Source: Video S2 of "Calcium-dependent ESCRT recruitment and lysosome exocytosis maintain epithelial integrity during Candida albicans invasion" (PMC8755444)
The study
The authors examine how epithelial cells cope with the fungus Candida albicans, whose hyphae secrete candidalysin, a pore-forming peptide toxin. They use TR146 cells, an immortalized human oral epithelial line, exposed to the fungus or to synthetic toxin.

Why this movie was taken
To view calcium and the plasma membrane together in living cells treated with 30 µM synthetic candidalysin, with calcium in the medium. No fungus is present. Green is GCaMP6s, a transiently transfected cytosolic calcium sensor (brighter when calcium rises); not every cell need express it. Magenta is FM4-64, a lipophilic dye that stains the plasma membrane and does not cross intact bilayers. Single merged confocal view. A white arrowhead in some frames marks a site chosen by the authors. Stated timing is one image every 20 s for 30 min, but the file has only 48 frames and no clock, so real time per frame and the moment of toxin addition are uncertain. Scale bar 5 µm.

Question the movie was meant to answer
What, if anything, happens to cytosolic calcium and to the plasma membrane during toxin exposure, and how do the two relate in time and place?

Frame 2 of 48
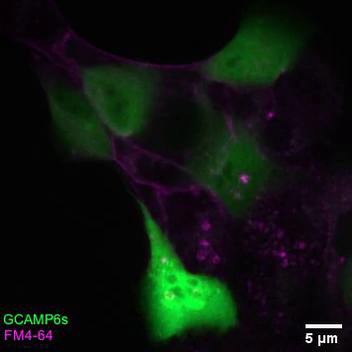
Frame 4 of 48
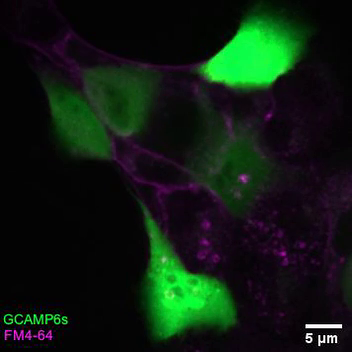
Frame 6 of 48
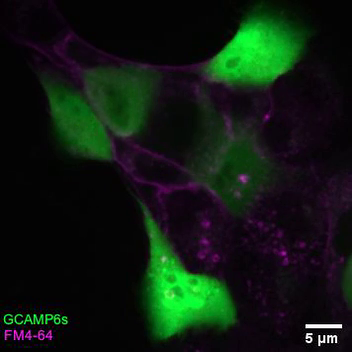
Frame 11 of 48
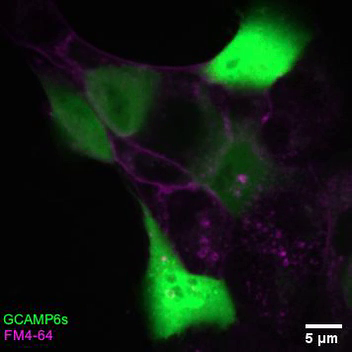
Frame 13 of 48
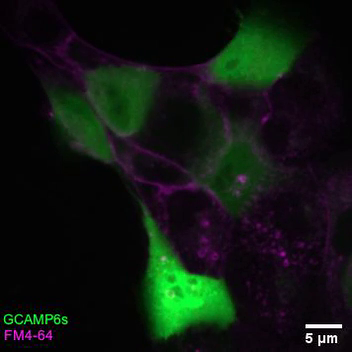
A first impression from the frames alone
The cell with a slow calcium ramp, not the cells with the sharpest surges, makes the most membrane. The left-margin cell climbs gradually to a crest at frames 6-7 and never surges abruptly, yet makes the only large FM4-64 cluster and bleb. The upper free-edge cell surges three times with small clusters, and the cell beside the left-margin cell surges at 18-19 with no clear build-up. Calcium-triggered repair would predict a link between calcium load and membrane response, but here peak brightness does not predict it. Duration of a moderate rise, local influx invisible to the bulk sensor, or toxin load could matter more. Alternatively, effective removal of pores could be why this cell's calcium stays low later. Sensor expression differs between cells, so absolute calcium cannot be compared.

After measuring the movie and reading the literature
Biggest calcium rise does not mark most blebbing
In one field of toxin-treated mouth cells, the cell with the most visible bright membrane build-up did not have the largest relative calcium rise, but this is one cell against two comparable neighbours in one optical plane, so it does not show that calcium load fails to control membrane shedding.

What cannot be tested comes first. Only this movie carries calcium and membrane together; it is one optical plane, with no toxin label and no untreated cells. Three of its six sensor-positive cells can be compared properly, so no rule linking calcium to budding can be established or overturned.

Candidalysin lets calcium in, and cells respond by budding off damaged membrane. The first reader noticed that the cell with the most visible build-up was not the one with the sharpest calcium surge.

The membrane difference is real. The left-margin cell gathers FM4-64 from about frame 12, reaching 4.67-fold while controls rise 1.25-1.43-fold, and a ring-shaped bleb follows. After drift correction it has 476 strongly brightened pixels, the upper cell 94 and the beside cell 4.

The calcium difference is partly real. Raw brightness misleads, because the left cell starts dimmer and the other two clip. I first thought this explained everything. Restricting the measurement to pixels that never clip said otherwise: the upper cell's relative rise exceeds the left cell's under all five baselines. Against the beside cell the order is unsettled, three baselines to two. After allowing for the field-wide step at frame 2, the left cell is lowest of the four large responders. Its rise is less abrupt, but takes five intervals against four for the beside cell, so 'slow ramp' is too strong; slow decay separates it better from the beside cell. Duration is not a better predictor, since the upper cell is high about as long and its integral is larger or equal.

So one pair of cells shows a larger calcium rise with a smaller visible build-up. My preferred reason is sampling: the paper's side views place toxin-induced blebs chiefly on the upper surface, and a horizontal plane favours a cell whose blebs point sideways. The authors also interpret bright FM4-64 as ruptured or separated bleb membrane, so it does not measure amount. This is inference. The upper cell also has a free edge and remains awkward for it.

The alternative that good budding keeps calcium low is already in the paper at population level: ALG-2 silencing gives fewer blebs and greater, longer calcium rises. In this movie the left cell's calcium falls below half by frame 14, barely after the cluster begins, so cause cannot be read from timing. For streptolysin O, more shedding per cell in low-damage experiments is reported. What remains new is one within-field mismatch, ordinary enough to need many cells and full volumes before it means anything.

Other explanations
1. Something other than bulk calcium sets budding: local influx or toxin dose (about 25%). For: upper v left mismatch; blebs are focal here, in Video S3 and Fig 4. Against: not measured; 1 pair of cells.
2. Efficient budding keeps later calcium low (about 30% that it contributes). For: the left cluster grows as calcium falls, no second surge, while the upper surges again at frames 33-34; ALG-2 silencing gives fewer blebs and greater, longer calcium. Against: calcium was already below half by frame 14, soon after onset at 12; the beside cell also returns to about baseline with almost no visible blebs.
3. Duration or integral sets budding (about 8%). For: left over beside (47.7 v 20.6). Against: upper is larger than left with three of four baselines (63.7 v 47.7; 68.6 v 39.8; 30.5 v 9.0) and about equal with the median (20.5 v 21.8), with smaller clusters.
4. Unequal sensor brightness and clipping explain the contrast (about 15%). For: left starts dim, 19 v 38 and 41, and clipping affects only the other two. Against: clip-free fold values keep upper above left. Starting dimness may also be lower resting calcium; this cannot be separated.
5. Drift or focus alone for the cluster (under 5%).
6. Terminal bleb belongs to the adjoining process of the lower cell (about 15%).

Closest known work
PMC8755444 (opened; source, nearest): same toxin and cells; blebs need external calcium; less budding goes with more calcium across siRNA populations. New here: a within-field pair of cells in which the larger calcium rise goes with the smaller visible build-up. PMC3931818 (passages opened): with streptolysin O, individual cells shed more microvesicles in efficiently repairing, low-damage experiments than in high-damage ones, and pores in blebs can be removed while cell-body calcium stays low; shedding therefore need not scale with global calcium. Differs: bacterial toxin, no calcium peak against shedding per cell in the passages read. PMC12847973 (passages opened): compares candidalysin repair with other toxins; no per-cell relation in the passages seen. PMC10907313 and PMC6491720: search abstracts only. PMC3131879: could not be opened.

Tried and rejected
My first version called the mismatch a sensor and clipping artefact; the clip-free test went against that for the upper cell and I withdrew it. Raw brightness ranking rejected (clipping, unequal sensor). Frame-1 baseline treated with caution. Beside-cell FM4-64 count corrected for overlap with the left cluster, right-edge count dropped as scale bar. Magenta inside saturated green cells not used (compression artefacts). Correlation not computed: three usable cells.

